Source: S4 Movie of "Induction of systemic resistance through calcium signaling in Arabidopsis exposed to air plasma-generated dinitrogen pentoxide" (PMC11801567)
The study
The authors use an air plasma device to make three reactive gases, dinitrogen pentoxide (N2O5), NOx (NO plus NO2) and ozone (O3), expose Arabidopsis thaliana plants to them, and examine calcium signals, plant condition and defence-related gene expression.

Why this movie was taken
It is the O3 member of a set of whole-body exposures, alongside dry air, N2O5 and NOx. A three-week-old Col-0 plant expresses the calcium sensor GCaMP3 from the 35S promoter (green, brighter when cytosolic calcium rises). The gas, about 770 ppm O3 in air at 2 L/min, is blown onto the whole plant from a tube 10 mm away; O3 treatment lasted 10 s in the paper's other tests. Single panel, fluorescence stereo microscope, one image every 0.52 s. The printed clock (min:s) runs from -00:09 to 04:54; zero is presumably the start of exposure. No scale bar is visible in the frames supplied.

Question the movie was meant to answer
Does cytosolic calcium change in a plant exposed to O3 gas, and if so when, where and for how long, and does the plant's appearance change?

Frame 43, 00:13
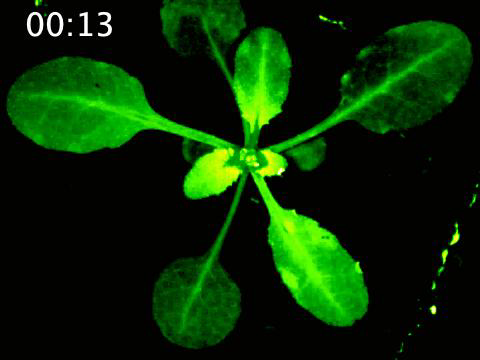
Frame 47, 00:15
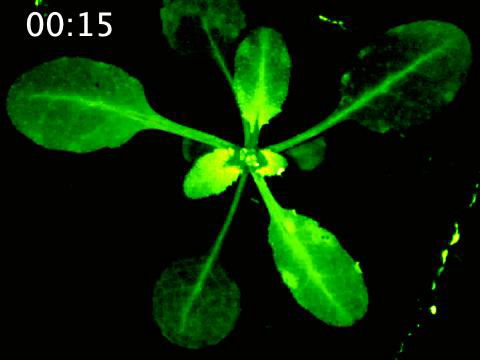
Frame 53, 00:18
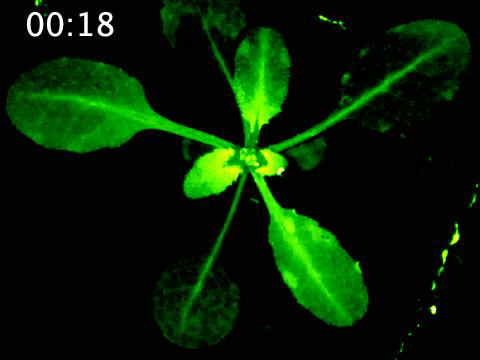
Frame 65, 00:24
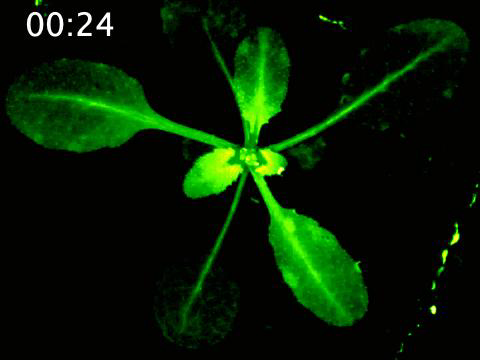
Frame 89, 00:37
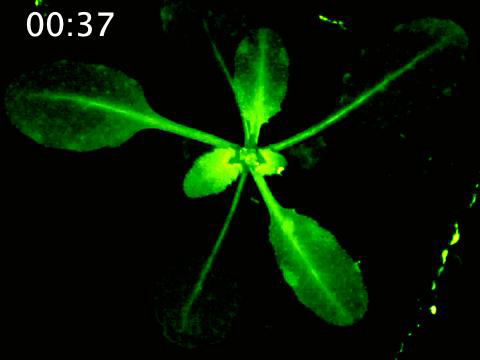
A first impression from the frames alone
Old laminae drop below their resting GCaMP3 signal within tens of seconds and stay there. The frames show these laminae visible at -00:09, bright at 00:05-00:07, near-black by about 00:15-00:24 and still fainter than at rest at 04:54. Calcium clearance alone should end near the resting level. Lasting cytosolic acidification, sensor oxidation, membrane rupture with sensor leakage, or calcium below rest could explain it. The loss is confined to lamina while midribs and petioles in the same leaves still glow, so it is not a global imaging change. If it is cell death, it would be remarkably fast and would end the useful calcium record in those cells.

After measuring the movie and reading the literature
Ozone-hit leaf blades lose their resting glow
In one ozone-exposed plant, three of seven measured leaf blades flash with the calcium sensor, become darker than before the gas within about 14 to 18 seconds and stay dark, probably because injured cells stop reporting calcium, though the cause was not tested.

The decisive tests are missing: no viability dye, pH sensor, calcium-insensitive GFP or second ozone plant. What follows is one plant and its seven measured leaves.

Three of the seven blades really do end darker than they began. The round, upper-right and hidden upper blades brighten about four- to six-fold, pass below their pre-response level at 14 to 18 s and lie near the display floor by about 60 s. At the end, 89-100% of their blade pixels are below half of that level. The left blade is partly lost, two blades end near rest and the young leaf ends at over twice rest. The round leaf keeps its outline and a faint vein net, so it has not curled away, although the upper-right tip does curl. Debris does not dim. None of the four other movies shows such a collapse.

Two parts of the first description need trimming. In the lost leaves the veins and petioles outlast the blade and are raised in the two petioles boxed at 60-90 s, but by the end one is near rest and one below it. And the dark blades re-brighten slightly late on, mainly along veins.

The cause is not settled. Calcium clearance should end at rest, not at the floor (inference). The authors saw wilting and curling within seconds of ozone, and damage a day later, so failing cells are the natural reading. But leakage, acid quenching, oxidation of the sensor and waterlogging of the leaf look alike in one green channel. In root-cap death, acidification comes early and proteins stay inside the corpse; ozone-treated suspension cells take about two hours to die. Cell rupture within 15 s should not be asserted. Leaf age is not shown to matter either: the three lost leaves responded one or two frames before the others, so they may have received more gas.

The size of the loss is unknown. The display clips its background, and the published peak (dF/F about 1.1) suggests a large offset was removed. The resting signal had also slipped by 8-24% in these leaves before the response. The direction is safe, the percentage is not.

The paper has most of this: black blades in Fig 3A, and a rapid fall with curling called acute injury. It does not say that some blades fall below rest, and its average settles slightly above zero. What remains is a modest caution: late ozone values averaged over these leaves may not be a calcium record everywhere. A GFP line, a pH sensor and a viability dye, on several plants, would decide it.

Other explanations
1. Reversible quenching by acid or oxidant in cells that survive, about 15%. For: speed, slight late re-brightening. Against: little recovery in 5 min; reported wilting.
2. Optical change (waterlogged air spaces, turgor loss, tilt, curl, defocus) as main cause, about 12%, and probably contributing. For: curling is reported and visible in the upper-right tip, and may explain part of the left-leaf loss. Against: round leaf keeps outline and faint vein net. No bright-field image tests it.
3. Calcium truly below rest, about 1%: would have to drive an already dim sensor to the display floor; untested.
4. Bleaching or lamp, about 1%: dry-air leaves dip by at most about 15% then rise, debris stable. The pre-response dimming of 8-24% in this movie is unexplained but too small.
5. Display floor exaggerating a modest loss, about 1% as whole cause. It alters size, not sign. Fig 3B peak dF/F of about 1.1 against a display rise of about 3.8-fold implies a large subtracted offset (inference).

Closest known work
Nearest is the source, PMC11801567 (opened): same movie, reports spike, rapid fall with curling, injury, and prints the black blades. Left as new: only that 3 of 7 blades fall below rest, which the plotted average hides.
PMC2954175 (opened in passages): ozone on Arabidopsis suspension cells, calcium influx, anion efflux, shrinkage, death plateau about 2 h; aequorin in culture, not leaf imaging over seconds.
PMC7615778 (opened in passages): root-cap programmed death, calcium rise and acidification, later membrane permeation, proteins retained; slower, developmental.
PMC10582025 (opened in passages): GCaMP3 plants given volatiles show calcium rises; no loss below rest in the passages read.
PMC3581458 (listing only): sudden vacuole collapse in Saintpaulia leaf cells on cooling.
Eight searches, titles and abstracts only, found no report of GCaMP falling below rest after ozone.

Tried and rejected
Lamp failure or bleaching as main cause (debris, dry-air control). Movement out of the ROI (rejected for the round leaf, partial for upper right and left). My first statement that veins and petioles of the lost leaves stay above rest: withdrawn after a check. Age grading: withdrawn as a claim, since dose is confounded. Recovering the raw zero from the shared step at 165-195 s failed: the step hardly scaled with brightness. Matching to Fig 3B gave inconsistent offsets, and late values disagree (ROIs unknown). Exponential decay fits gave 5-7 s in lost blades and 10-23 s in others; descriptive only because of clipping and saturation.

